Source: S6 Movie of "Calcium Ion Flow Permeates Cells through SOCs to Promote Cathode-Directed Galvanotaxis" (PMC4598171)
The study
The authors place cultured cells in a narrow PDMS chamber, apply a direct-current electric field through agar bridges, film the cells, and test which ions, channels and signalling pathways affect their movement.

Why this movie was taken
It is part of the inhibitor tests on primary mouse skin fibroblasts in a 5 V/cm field. The frames seen have four panels: LY294002 (PI3K inhibitor, 30 µM) top left; Y27632 (ROCK inhibitor, 10 µM) top right; CB, cytochalasin B (blocks actin polymerization, 1 µg/ml) bottom left; U0126 (MAPK pathway inhibitor, 10 µM) bottom right. The caption also names AG1478 (RTK inhibitor) but not CB, so panels may change during the file. No fluorescent marker is described for these migration recordings; the green is probably only image tint. The arrow marks the field (EF), pointing right. The paper gives one image every 6 min for 7 h; the printed clock reads 1h to 7h. A 100 µm scale bar is labelled bottom right; magnification differs between panels.

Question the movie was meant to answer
How do the fibroblasts move and orient in the field under each inhibitor, and do the treatments differ?

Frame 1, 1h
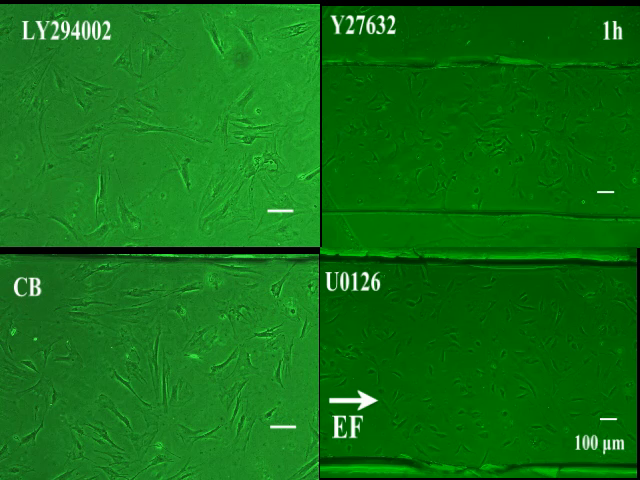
These are primary mouse skin fibroblasts, connective-tissue cells that crawl individually over the floor of a narrow channel while a 5 V/cm field runs along it; by convention the arrow points toward the cathode. From other work, a crawling fibroblast pushes its front out by actin polymerization, grips through adhesions and retracts its rear by ROCK-driven myosin contraction, while PI3K and MAPK signalling help regulate protrusion and adhesion turnover. The insulating membrane keeps most of a steady field outside the cell, so the cue probably acts at the surface, by redistributing charged membrane proteins or shifting membrane voltage and ion flux. Each inhibitor removes one link, asking whether the cell still moves, and whether it still reads direction.

At the start, under the clock's first-hour label, most cells remain attached and spread under all four drugs, as spindles or polygons with tapering processes. Their long axes point many ways, with no common alignment across the field. Cytochalasin-treated cells include some rounded, bright ones, but many stay elongated, so this dose has not collapsed cell shape generally. The fibroblasts under Y27632 and U0126 look smaller mainly because of lower magnification. One frame cannot reveal migration, and without an untreated or field-free panel, drug and field effects cannot yet be separated.

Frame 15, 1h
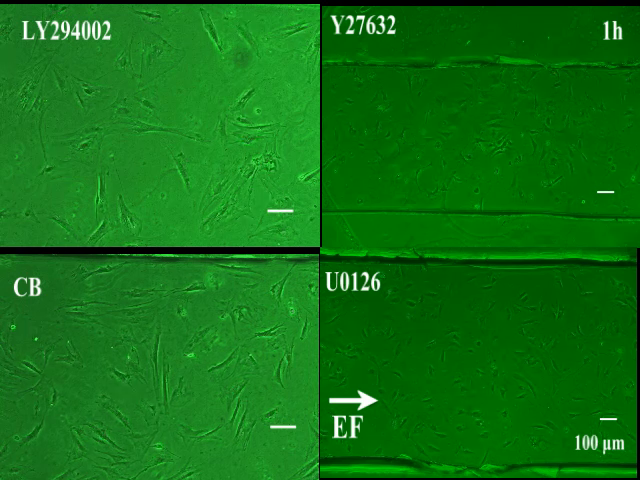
The fibroblasts are remodelling their edges more than travelling. In LY294002, several cells draw in thin extensions and become more compact while their bodies stay near their starting places, so protrusion and retraction still operate with PI3K inhibited, but without clear net displacement along the field so far. In cytochalasin B, one spindle near the tall, parallel pair loses its long tail late in the interval and shortens toward its body, while the pair and most neighbours hold their positions. Such a recoil probably means that an adhesion let go and the residual tension pulled the process in; this suggests that existing contractile actin survives even if new polymerization is slowed.

The U0126 cells barely shift. Y27632 cells also show no common drift, though low magnification and weak contrast could hide small movements. No panel has developed a shared axis relative to the field. The clock still reads 1h, so this could be a slow start to the response rather than a block of direction sensing.

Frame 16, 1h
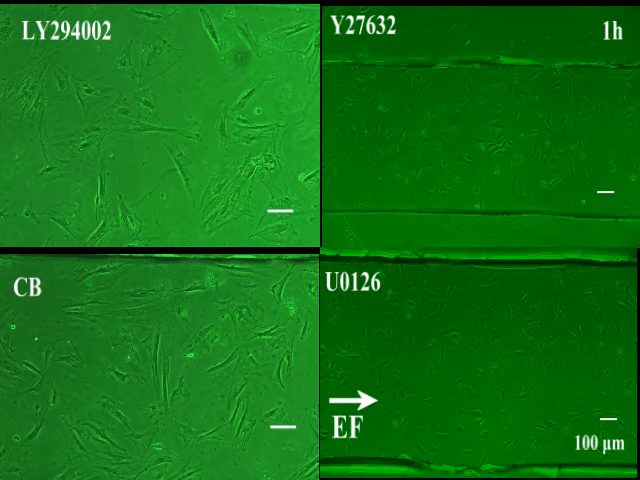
The fibroblasts under LY294002 keep reshaping in place, extending as well as retracting. The spindle near the centre of the field, compact at the start, now carries a longer thin tail at its lower end, while the process running up and back from it, already present earlier, stays anchored and its body barely moves. In the crowded group beside it, the lowest cells have broader, pointed margins, and the long neighbouring cell draws its tip in slightly. These opposing changes fit local actin assembly and adhesion turnover continuing with PI3K inhibited. The file refreshes its picture here, so changes from the previous minutes appear at once and their abruptness says nothing about cell speed.

Most cytochalasin-treated fibroblasts keep their positions and outlines, including the tall parallel pair, consistent with protrusion being limited by reduced actin polymerization, but not proof of it. Under Y27632 and U0126, small shape changes are visible, but the interval is too short to judge drift. The clock still reads 1h, so a slower response remains possible.

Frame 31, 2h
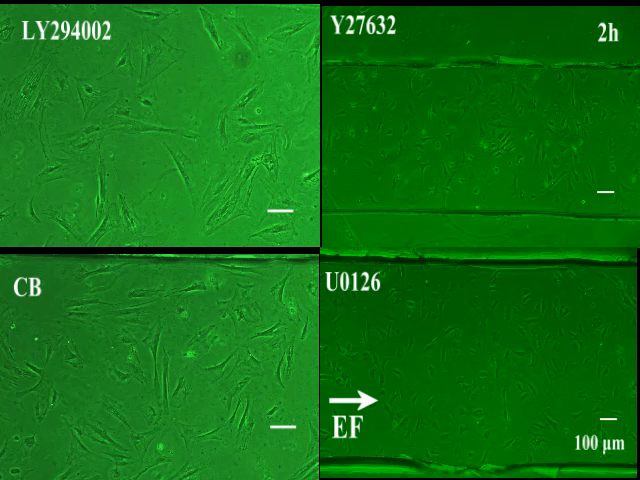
The fibroblasts under U0126 and Y27632 have begun to crawl toward the cathode. As the second hour begins, features of U0126 cells have advanced along the field at about 13 µm/h on average and those of Y27632 cells at about 9 µm/h, with few moving back, while the channel walls stay fixed. Direction is therefore still read with MEK–ERK signalling or ROCK inhibited. More cells in both channels also lie across the field, an orientation many galvanotaxing cells adopt [PMC12193095]. Under Y27632, a few cells near the lower wall show longer, branched processes; weak rear contraction can leave tails to release late.

LY294002 and cytochalasin-treated cells hardly travel, about 1 µm/h. Under LY294002, the spindle in the lower left corner turns steeper, a small cell above it broadens its margins, and the long cell lying along the field stays anchored.

Under cytochalasin, the left cell of the tall pair becomes drawn out to a narrow neck, with a broad, armed upper part and a slender lower one. Remaining myosin tension probably does this, and partial actin assembly probably persists too.

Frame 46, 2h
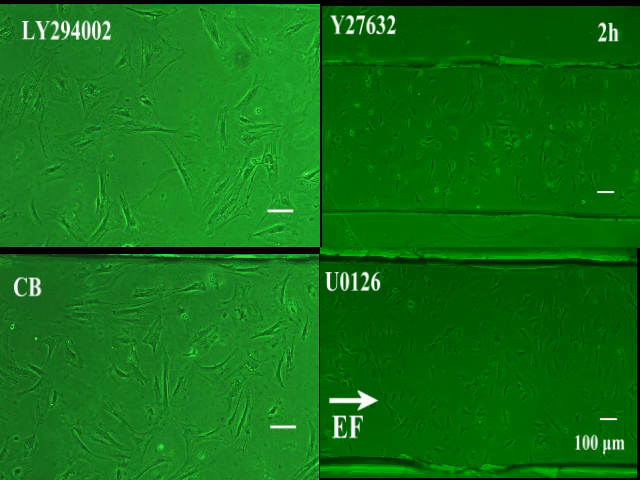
The fibroblasts under Y27632 and U0126 are travelling toward the cathode while they turn across the field. Y27632 cells speed up to about 27 µm/h on average and U0126 cells hold about 11 µm/h. In Y27632, the tight stack of parallel cells in mid-channel moves cathodeward, loosens and its members separate. In both channels more slender cells lie crosswise, so some advance broadside, with a long flank leading. Turning could come from retracting processes that face the electrodes while keeping those at right angles, which would also reduce the voltage difference across the cell. Neither step appears to need full ROCK or full MEK–ERK activity.

Under cytochalasin, the neck in the left cell of the tall pair gives way. Its upper part draws up into a short, broad body, and a slender body is left standing beside the tall cell, so this is either one cell torn apart, a division, or two cells that had overlapped. Cytochalasin-treated cells otherwise stay in place. LY294002 cells remodel individually and travel only about 1 µm/h: a compact cell in the upper left spreads, while the long cell along the field keeps its axis.

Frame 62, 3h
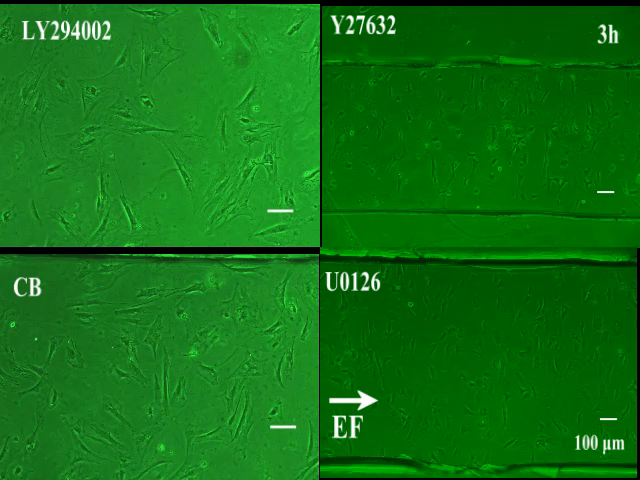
The fibroblasts under Y27632 strengthen the cross-field trend while moving steadily toward the cathode. More of them become narrow and lie at right angles to the field, and several to the right of mid-channel extend long, thin processes toward the side walls, as the population advances at about 27 µm/h. Protrusion and translocation therefore continue with ROCK inhibited. In serum-fed 3T3 fibroblasts, the same dose of Y27632 also left cathodal direction intact and raised speed [PMC11231101]. Weak myosin contraction may help, by loosening adhesions and letting the front advance more freely. U0126 cells drift the same way at about 11 µm/h and are also becoming more crosswise.

LY294002 cells show little alignment and almost no travel, about 1 µm/h. The long cell along the field draws in its cathode-facing tip, and small cells in the upper left become more compact, so the earlier spreading there was temporary. Under cytochalasin, a curved cell right of the tall cell shortens into a compact body, while others stay elongated in mixed directions and in place. Movement and orientation thus appear to differ between treatments, but different starting shapes and magnifications make this tentative.

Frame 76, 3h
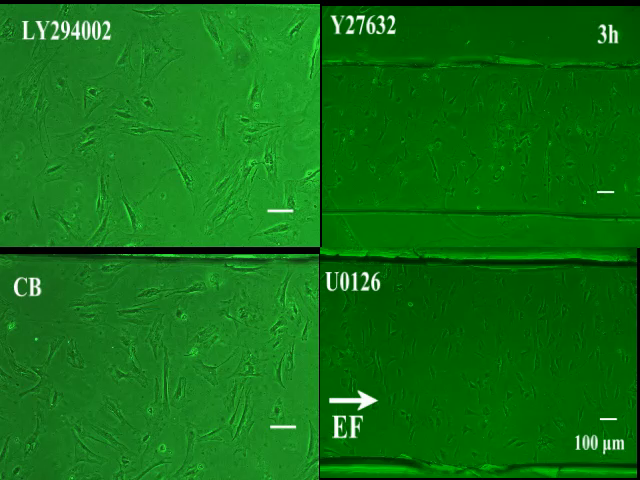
The fibroblasts under Y27632 keep crawling toward the cathode, at about 23 µm/h, while turning over the long processes that form their cross-field shape. Near the lower wall, the forked pair detaches at its lower junction and draws in its fine extensions, leaving a shorter, thicker spindle still steep to the field, and the mid-channel cluster thins out as its cells move on. Farther along the channel, another long cell still lies across the field. Retraction therefore continues with ROCK inhibited, probably through residual myosin activity or adhesion release. U0126 cells advance at about 11 µm/h and become markedly more crosswise, so alignment and travel develop together.

LY294002 cells travel little so far, but turning has started: a slanting spindle above the crowded group shortens and swings almost upright, while a spindle in the lower left keeps a thin process. Under cytochalasin, the tall cell stays in place and a nearby compact cell becomes more multipolar, fitting limited residual actin remodelling with almost no displacement.

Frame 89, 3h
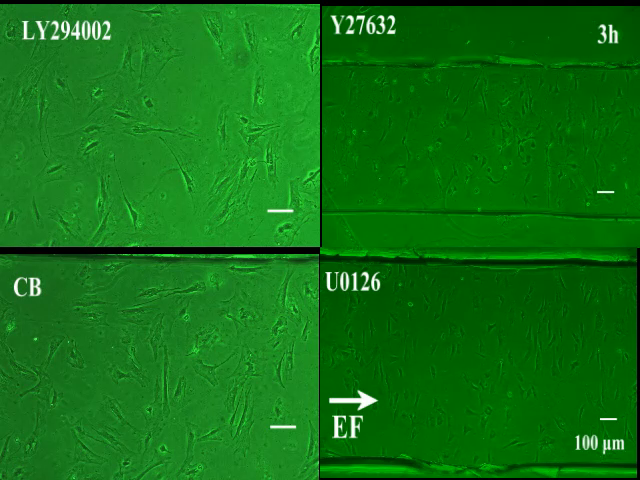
The fibroblasts under Y27632 keep migrating toward the cathode, near 28 µm/h, while the processes that give them their crosswise shape turn over. The thick spindle near the lower wall brightens and gathers but stays steep, and some mid-channel cells become curved or compact. With ROCK inhibited, uneven retraction probably leaves flexible, bent tails. U0126 cells remain largely crosswise and advance at about 12 µm/h.

LY294002 cells now begin to travel too. Over this interval their features shift cathodeward at about 5 µm/h on average, with several cells moving clearly and others, including the central one along the field, staying put. More cells stand crosswise, including a lengthening spindle on the left, so alignment and migration with PI3K inhibited may be slow rather than absent. A cell lying along the field in the lower right corner holds its length at first, then draws in to a compact body within a few minutes, as if its adhesions let go under contractile tension; early damage could look similar. A second, upright cell just above it stays extended.

In cytochalasin, a broad cell right of the tall cell narrows, with hardly any displacement.

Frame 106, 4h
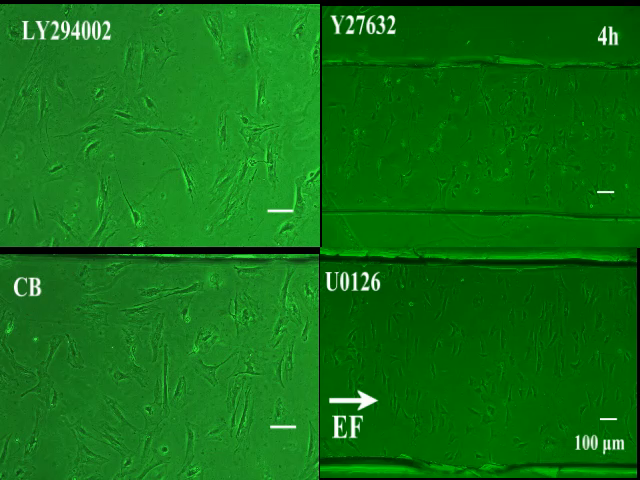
The fibroblasts under Y27632 stop gaining crosswise alignment as they remodel, and their cathodal travel slows to about 17 µm/h. Several curved mid-channel cells draw in to shorter, compact bodies, and the long, thin cell to their right becomes less extended. Near the lower wall, by contrast, a cell gathers into a broad, branched body beside a fixed line on the floor. With ROCK inhibited, protrusions can form and withdraw, but weak tension may leave cells unable to stabilise one axis; declining health over hours could also compact them. U0126 cells stay largely crosswise and still advance at about 8 µm/h, so low MEK–ERK activity seems compatible with both shape and direction.

Under LY294002, the cell that drew in within minutes in the lower right corner remains attached and looks flatter, which weakens the damage explanation, while the separate cell above it lengthens upright. The central cell keeps its axis along the field, shortening only at its cathode-facing tip; elsewhere the cells creep cathodeward, about 2 µm/h on average. In cytochalasin, the tall cell holds its place while a cell to its right spreads pointed processes.

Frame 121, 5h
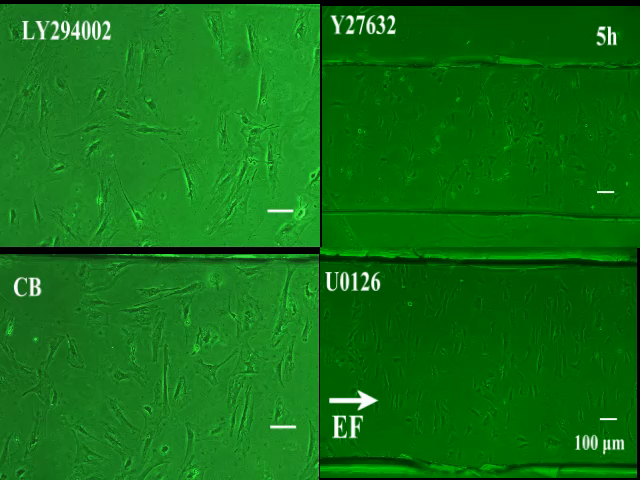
The fibroblasts under Y27632 and U0126 keep moving toward the cathode, at about 15 and 11 µm/h, and the U0126 population holds its crosswise orientation best. Its slender cells advance largely side-on, so both axis and direction persist for hours despite MEK inhibition.

Under LY294002, the upright cell at the edge of view in the lower right corner, drawn out at the start, collapses within minutes into a broad body, then gathers more slowly into a compact, bright one with thin strands left where it had been attached. It is a different cell from the neighbour just below, which drew in earlier and stays flat. Rapid retraction, bright rounding and leftover retraction fibres fit a cell entering division, though damage with failing adhesions could also look like this. The central cell keeps its axis along the field, while the panel as a whole creeps cathodeward at 2 to 3 µm/h.

With ROCK inhibited, the branched cell near the lower wall loses its broad form; mid-channel cells remain mixed in orientation. In cytochalasin, the tall cell stays put while several neighbours change outline with almost no net travel, consistent with limited residual actin turnover.

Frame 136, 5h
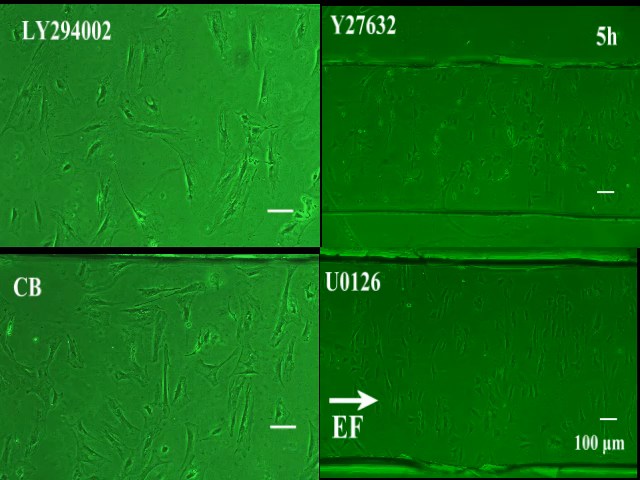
Under LY294002, the compact fibroblast in the lower right corner stays rounded for much of the interval, about half an hour in all since it drew in, then quickly breaks into a larger, bright, lobed outline. By the end it shows two parts, a small body with a dark centre and a larger lobed one. This looks like blebbing, in which cortical contraction pushes membrane outward where it has come loose from the actin cortex. Blebs accompany both apoptosis and division; rounding followed by two parts favours division, but with no nuclear label and part of the cell near the edge of view, injury remains possible. The flat neighbour below is unaffected, so the event is local.

Elsewhere in that panel, a cell just above the central one swings from lying along the field to a steeper angle, and a small cell at lower left draws in its tapered ends. LY294002 features now shift cathodeward at about 4 µm/h, although the central cell still follows the field.

Under cytochalasin, the tall cell holds its place while a few smaller neighbours change outline. U0126 cells stay crosswise and drift at about 10 µm/h; Y27632 cells, more mixed in shape, drift at about 14 µm/h.

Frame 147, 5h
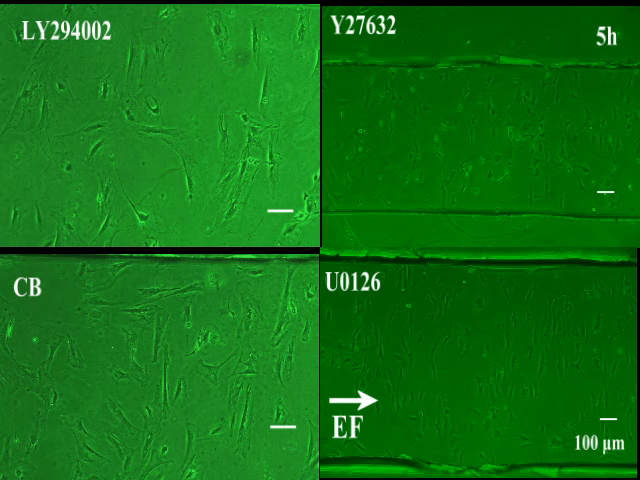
The bright, lobed LY294002 fibroblast in the lower right corner passes out of its most active blebbing. Its lobes shift and swell for a while, then draw in, leaving a larger upright body with dark patches and a pointed upper end, and a smaller bright one at its foot. Blebs retract when cortical actin and myosin reassemble beneath the bulged membrane, so this could be recovery. Two daughters settling after division fit the two bodies, but apoptotic fragmentation would also leave separate bodies, and the edge of view cuts off part of the cell. Its long neighbours barely respond.

The central LY294002 cell still follows the field, and the long-tailed cell below it keeps its tail, so adhesions there hold while tension persists. Other cells in the panel move on toward the cathode, about 4 µm/h averaged over all features. Under cytochalasin, the tall cell remains in place and net travel is close to zero. U0126 cells stay crosswise and advance at roughly 5 µm/h, while Y27632 cells, mixed in shape, advance at about 13 µm/h. Local remodelling and directed travel therefore run side by side.

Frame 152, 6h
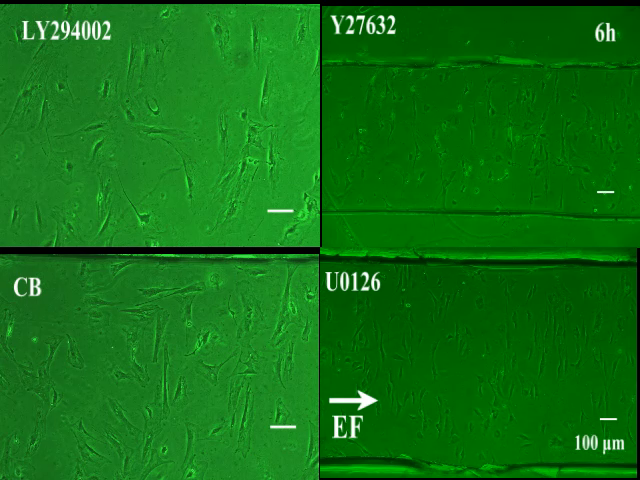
The fibroblasts keep their adhesions and axes over this short interval of about ten minutes, while Y27632 and U0126 cells step slightly farther toward the cathode, continuing the drift of the previous hours. The clearest local feature is in the lower right corner under LY294002, where the two bodies left after blebbing stay close together and the lower, bright one edges up against the upper. The flat neighbour below them is a separate cell, present throughout, so the slanting outline here is three bodies in a row rather than one spreading group. Continued attachment would fit recovery or daughters settling after division better than continuing apoptosis, though part of the group lies outside the view.

The central LY294002 cell still follows the field, and the long-tailed cell below it holds its thin process. U0126 cells remain crosswise, Y27632 cells mixed, and the tall cytochalasin-treated cell stays in place. Orientations change over hours, as adhesions turn over, rather than within minutes.

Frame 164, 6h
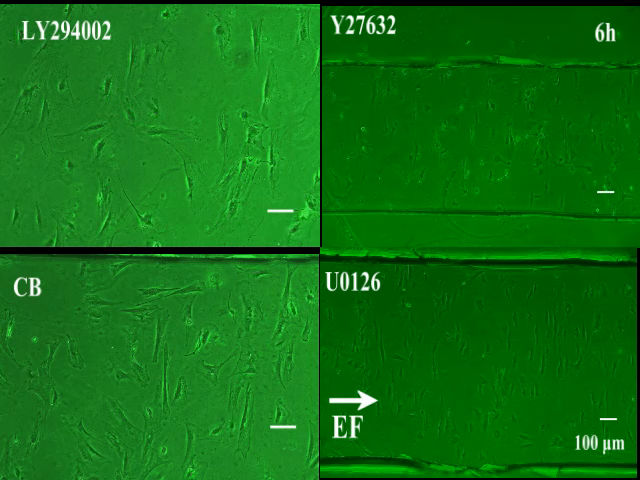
The fibroblasts keep their overall arrangement while individual cells rework their edges. Under LY294002, the small curved cell above the central one, looped around a clear gap at first, closes up midway into a short, pointed body, probably as an arched edge withdraws. The crescent-shaped cell to its lower left also becomes more irregular. In the lower right corner, the dark, pointed cap of the formerly blebbing group shrinks and the lower bright body draws close to the upper one, which further favours recovery or settling daughters over continuing apoptosis, without separating those two. The central cell still follows the field, while the panel's features creep cathodeward at about 3 µm/h.

Under Y27632, cells advance at about 14 µm/h, with few moving back, so slack, weakly contracted tails do not stop net travel. U0126 cells stay crosswise and move at roughly 5 µm/h, somewhat slower than in earlier hours. In cytochalasin, the tall cell and the multipolar cell to its right hold their places and outlines, and net travel is below 1 µm/h. Directed movement thus continues in three of the four panels, and is weakest where actin assembly is limited.

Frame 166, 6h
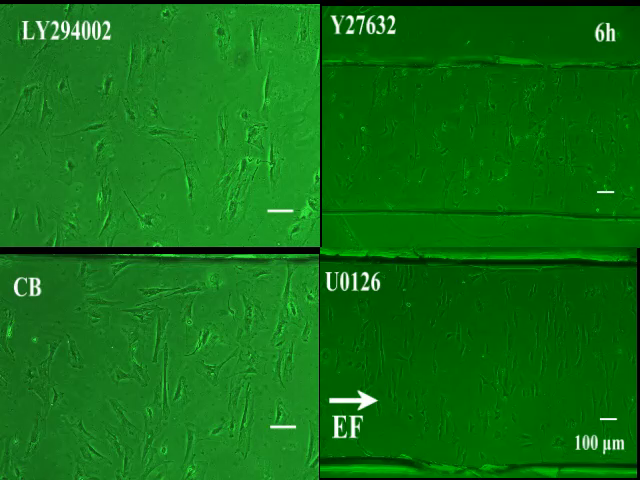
The fibroblasts themselves advance little here, because these frames fall within about one camera interval; what appears is a refreshed picture that shows changes of the preceding half hour. Under LY294002, the lowest cell of the crowded group has lost the thin process that trailed from its lower end, while its body and neighbours stay put. Adhesions at that tip have probably released, so tail retraction still works with PI3K inhibited, but its speed cannot be read from this step.

In the lower right corner, the oval body that stands out more clearly is the neighbour that drew in about 3 h into the recording; it has lain below the blebbing cell throughout. Its separation therefore says nothing for or against division above it. The formerly blebbing group remains bright and compact. The central cell still follows the field, and the long-tailed cell below keeps its process.

Under cytochalasin, the tall cell and most neighbours hold their shapes. U0126 cells stay crosswise and Y27632 cells mixed. Drift cannot be judged over so short a step.

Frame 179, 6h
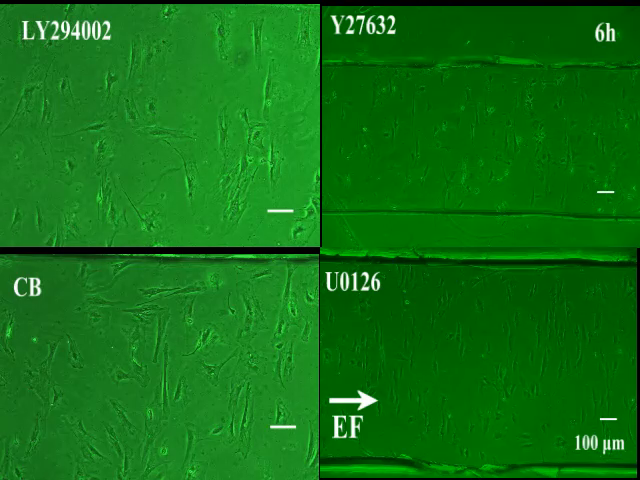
The fibroblasts continue to extend and retract processes while three populations creep toward the cathode, and under LY294002 a compact cell now lengthens. The small rounded cell just above the polygonal one, beside the crowded group, keeps its shape at first, then over the later part of the interval draws out into an upright spindle whose lower end reaches its neighbour. This suggests that actin-driven protrusion and new adhesion can restore an elongated shape with PI3K inhibited. Its new axis lies across the field, but contact with the neighbour could guide it as much as the field does. The central cell still follows the field, so alignment remains partial, and the panel's features shift cathodeward at about 3 µm/h.

In the lower right corner, the formerly blebbing group loses its bright outline and spreads into a branched form at the edge of view, fitting recovery or daughters settling after division, and making continuing apoptosis less likely. The flat cell below it is its older neighbour.

Under cytochalasin, the tall cell stays anchored with only small changes around it. U0126 cells remain crosswise and drift at about 7 µm/h; Y27632 cells, more mixed, drift at about 12 µm/h.

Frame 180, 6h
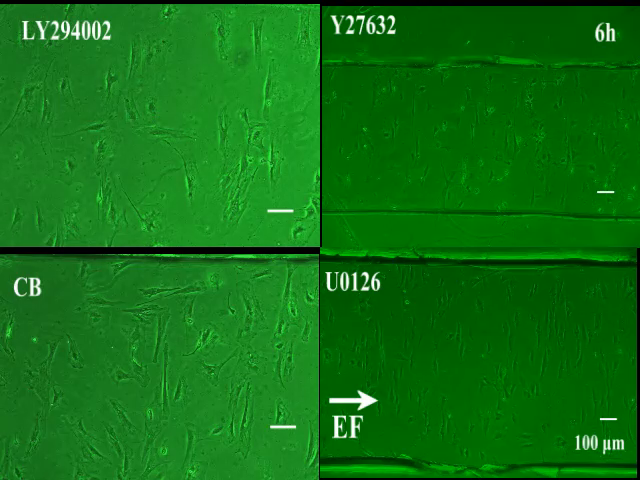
The fibroblasts do not visibly change here, because the two frames fall within one six-minute camera interval. The stillness therefore gives no evidence that adhesions are stable or that crawling has stopped; Y27632, U0126 and LY294002 cells were moving toward the cathode just before.

Under LY294002, the newly elongated spindle still meets its neighbour, the long-tailed cell keeps its process, and both the branched cell that had blebbed and the flat cell below it remain attached in the lower right corner, which fits recovery or division better than death. My repeated attention to the central cell understated the alignment here: most elongated LY294002 cells now stand steeply across the field, with that cell and the one to its left as the main exceptions. Full PI3K activity is therefore probably not required for turning crosswise, although without field-free cells this remains an inference.

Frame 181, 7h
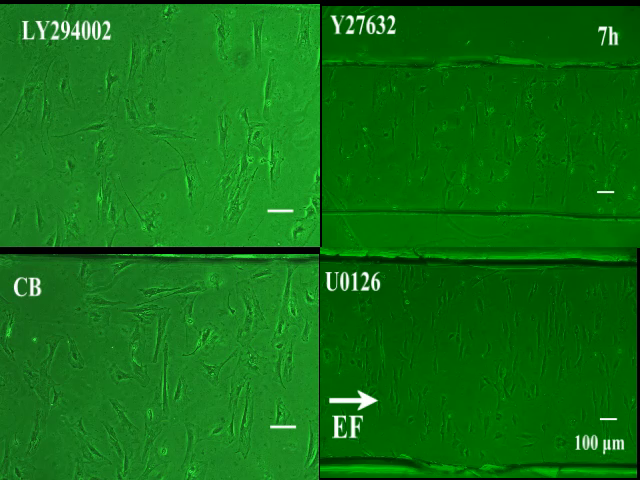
The fibroblasts still show essentially the same moment, now under the seventh-hour label, so their apparent rest carries no information about movement. Under LY294002, even the finest processes, including the long tail of the cell below the central one, are where they were.

The accumulated effect of the field is clear in their orientation. U0126 cells are the most uniformly crosswise, and most elongated LY294002 cells stand steeply, with the same few exceptions. Slightly sharper contrast under Y27632 shows many slender cells crosswise among compact ones, so "mixed" understated their alignment. Cytochalasin-treated cells are divided: many in the lower part of the panel have also become steep, while several near the upper wall still lie along the field. Turning is thus not abolished by this dose, although their travel has nearly ceased, so alignment may need less actin assembly than migration does; starting orientations also differed.

Turning therefore probably does not require full PI3K, ROCK or MEK–ERK activity, but without untreated or field-free cells in this recording, neither the turning nor the differences in travel can be firmly attributed to the drugs.

